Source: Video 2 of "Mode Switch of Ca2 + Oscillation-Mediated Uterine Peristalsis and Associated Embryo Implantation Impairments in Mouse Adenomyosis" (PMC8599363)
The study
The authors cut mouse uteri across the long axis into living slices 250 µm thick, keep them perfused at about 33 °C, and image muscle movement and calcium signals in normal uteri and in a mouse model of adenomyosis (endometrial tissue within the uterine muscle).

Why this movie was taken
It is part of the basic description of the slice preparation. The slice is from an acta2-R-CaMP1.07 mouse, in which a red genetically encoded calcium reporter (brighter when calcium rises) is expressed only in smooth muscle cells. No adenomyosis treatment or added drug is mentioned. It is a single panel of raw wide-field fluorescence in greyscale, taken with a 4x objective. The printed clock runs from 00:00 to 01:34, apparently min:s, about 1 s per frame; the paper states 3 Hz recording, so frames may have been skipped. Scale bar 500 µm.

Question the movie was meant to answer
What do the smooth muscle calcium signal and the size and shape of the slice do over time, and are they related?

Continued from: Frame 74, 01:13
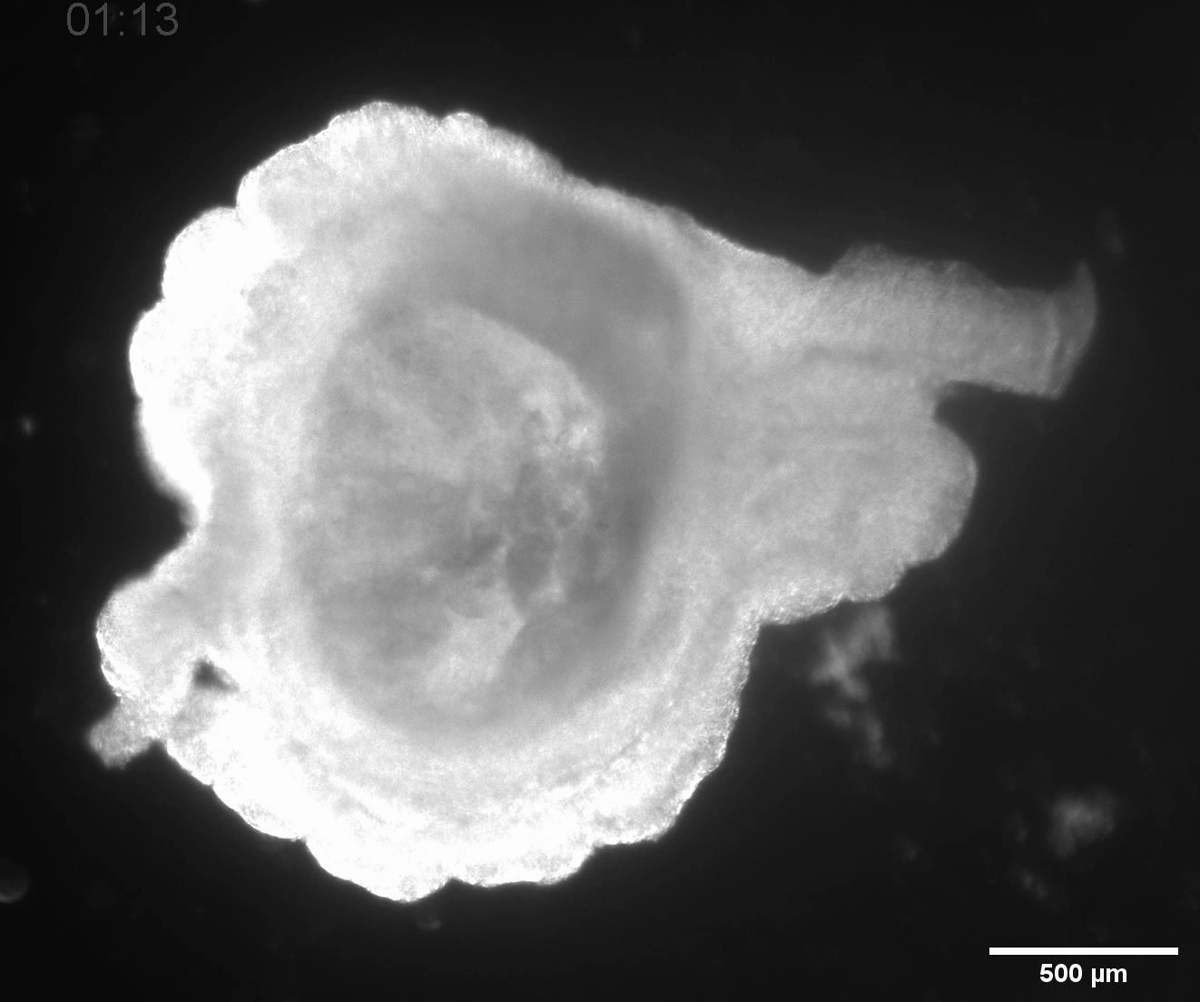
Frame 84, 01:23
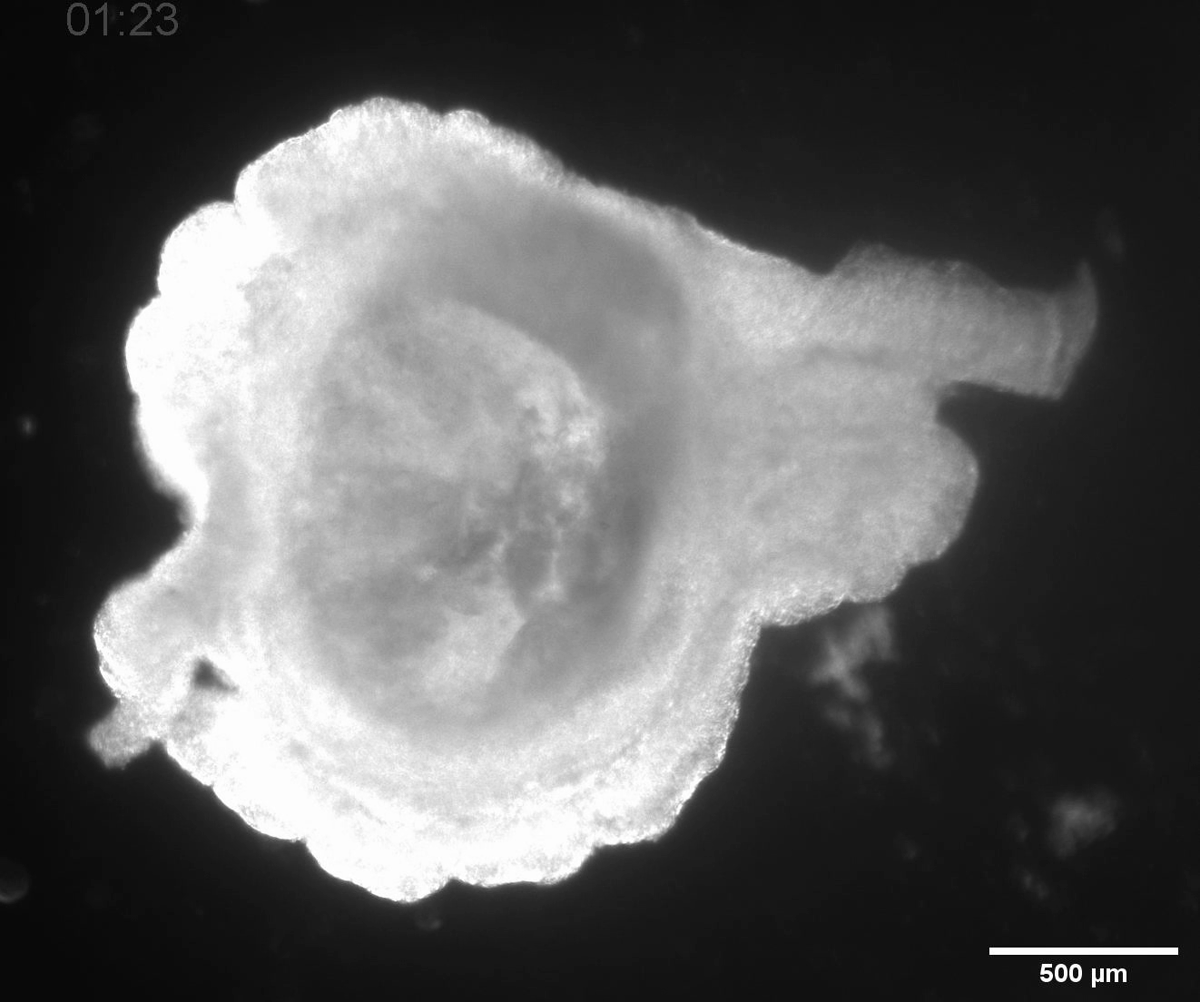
The uterine muscle remains quiet and keeps relaxing slowly. From 01:13 to 01:23, about two earlier cycles, no twitch or R-CaMP rise appears, and the unsaturated upper muscle stays at its resting signal. The wall above the notch moves outward by about 15 µm and the lobe just below the notch by less than 10 µm, while the endometrial core widens slightly. The lower rim stays put.

This slow drift at resting calcium fits passive recoil as the last cross-bridges detach. Relaxation is not complete, because the wall above the notch still stands about 50 µm inside its starting position, nearly a third of its deepest shortening. The membrane is probably resting below the threshold for action potentials, so L-type calcium entry stays low and gap junctions have no burst to spread. The slice also held still for about 21 seconds before its first contraction, so this could be an ordinary interval between series. Fatigue or light damage could also silence it; only renewed activity would argue against those.

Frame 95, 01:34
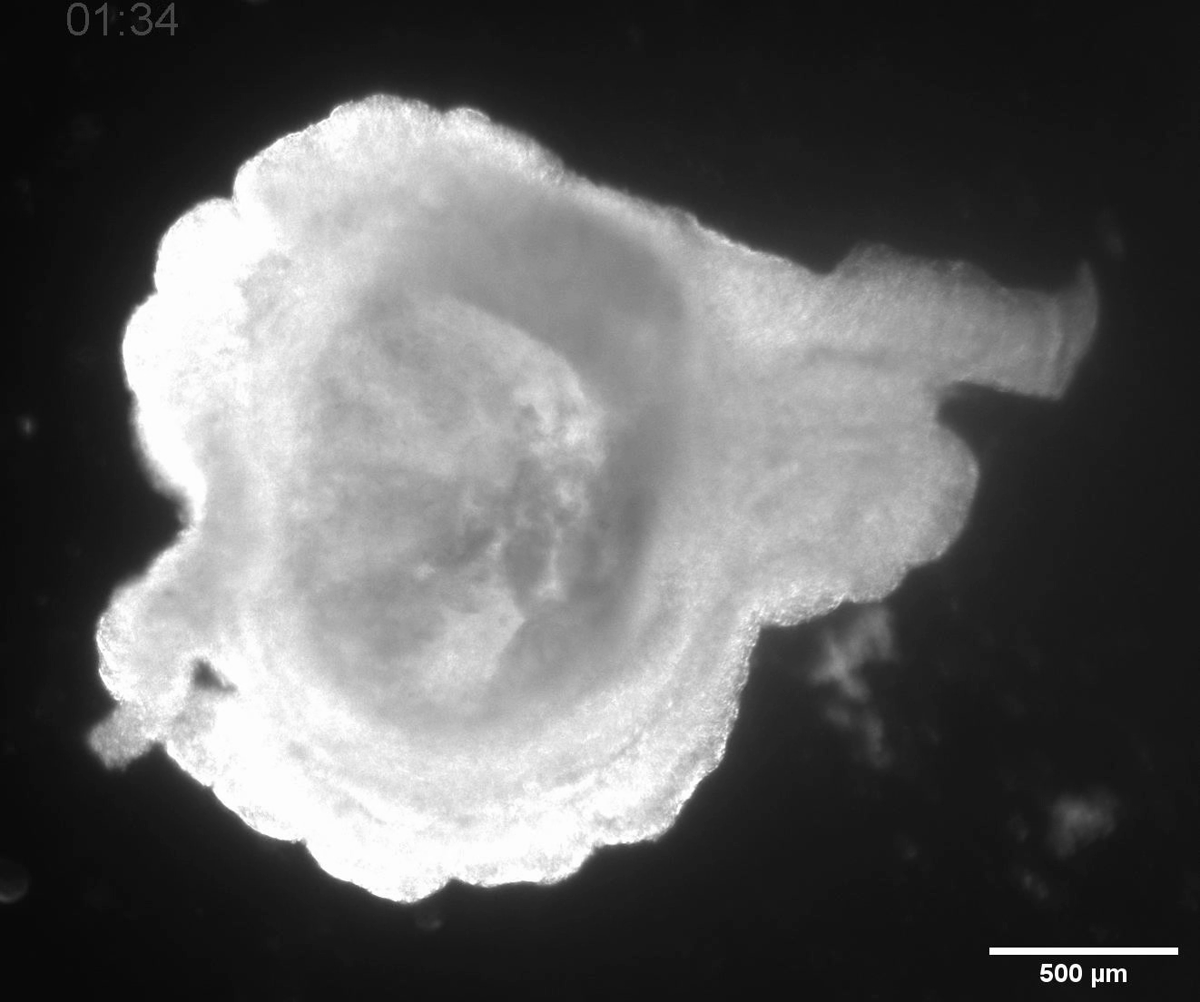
The uterine muscle stays quiet to the end of the movie. The wall above the notch drifts outward by about 10 µm more while the lobe below it eases inward by a few micrometres, and the endometrial core keeps nearly its shape. This slow, uneven settling, with R-CaMP in the unsaturated upper muscle still at its resting level, fits viscoelastic readjustment better than circular muscle shortening. The wall above the notch ends about 40 µm inside its starting position, roughly a quarter of its deepest shortening, so some slowly detaching cross-bridges or unrecovered tissue strain probably remain there; the lower rim is fully back.

The silence since the last twitch at 00:58 now lasts about 36 seconds, against at least 21 before the first contraction. It could still be an ordinary pause, with the membrane probably repolarized and calcium entry low, but no new burst arrives to rule out fatigue or light damage.

Across the movie, calcium and shape are linked: both are quiet, both cycle during the spontaneous series with calcium ahead by one to three seconds in the readable upper muscle, then calcium returns to rest while shape follows slowly. That supports calcium-driven contraction, but timing alone does not prove cause, and saturation prevents reading the outer bundles.

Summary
The uterine slice acts as a coupled sheet of muscle around a soft endometrial core. Smooth muscle excitation raises calcium, probably through L-type channels and with spread by gap junctions; myosin then shortens the circular coat and squeezes the core. The muscle was quiet until 00:21. A first contraction began beside the notch, opposite the presumed mesometrium, at 00:22, reached the upper muscle and mesometrial side about two seconds later, peaked at 00:26 and partly released at 00:28. A tighter one peaked at 00:32. Five more twitches came every 5–6 s, peaking near 00:37, 00:42, 00:47, 00:52 and 00:58. At each of these peaks the wall above the notch stood about 170–175 µm inside its starting position, and between twitches it stayed 120–130 µm in, so residual tone probably persisted. From 00:59 the muscle relaxed, quickly and then as a slow creep to 01:34, and that wall ended about 40 µm short of its start.

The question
The movie answers this, with limits. Shape is clear: the slice is steady, contracts in seven cycles, then slowly widens. Calcium is related. In the unsaturated upper muscle R-CaMP is flat for 21 s, rises 4–5% in the first contraction, and then peaks as each narrowing begins and falls while the wall is still tight. That lead is one to three seconds, sampled once per second. It is higher while narrowing than while widening at the same shape, so thickening alone does not explain it. It returns to rest by about 01:02 and stays there. The effect is small and read in one region: saturation hides the outer bundles, and the inner wall and endometrial core dim with each squeeze, probably optically. Correlation does not prove cause.

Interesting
The calcium peaks shrink from about 7% to 4% during the series, while the twitches stay as deep. Resting brightness recovers to within 1% of its start, so bleaching is an unlikely explanation. Carried-over myosin phosphorylation, fewer active cells or reporter behaviour could explain it. The decline is modest, the cause uncertain. Full-rate calcium and force recording, with myosin phosphorylation assays, could separate these.

After the last twitch calcium is at rest within about four seconds, yet the wall creeps for over 30 s. Slowly detaching cross-bridges or viscoelastic tissue could explain this; I am confident of two phases, with time constants near 3 s and 20 s. Myosin inhibition during the creep would speed recovery if cross-bridges hold it.

The upper wall moves strongly and keeps its tone, whereas the lower wall near the notch moves at most about 70 µm, lets go much more fully between twitches and recovers almost fully; the bottom rim hardly moves. Adhesion or tethering could hold it, or its muscle may be less active; saturation hides which. I am sure of the asymmetry, unsure of the cause. Rotating or freeing the slice and using lower exposure would show whether stillness follows the anatomy or the mounting.

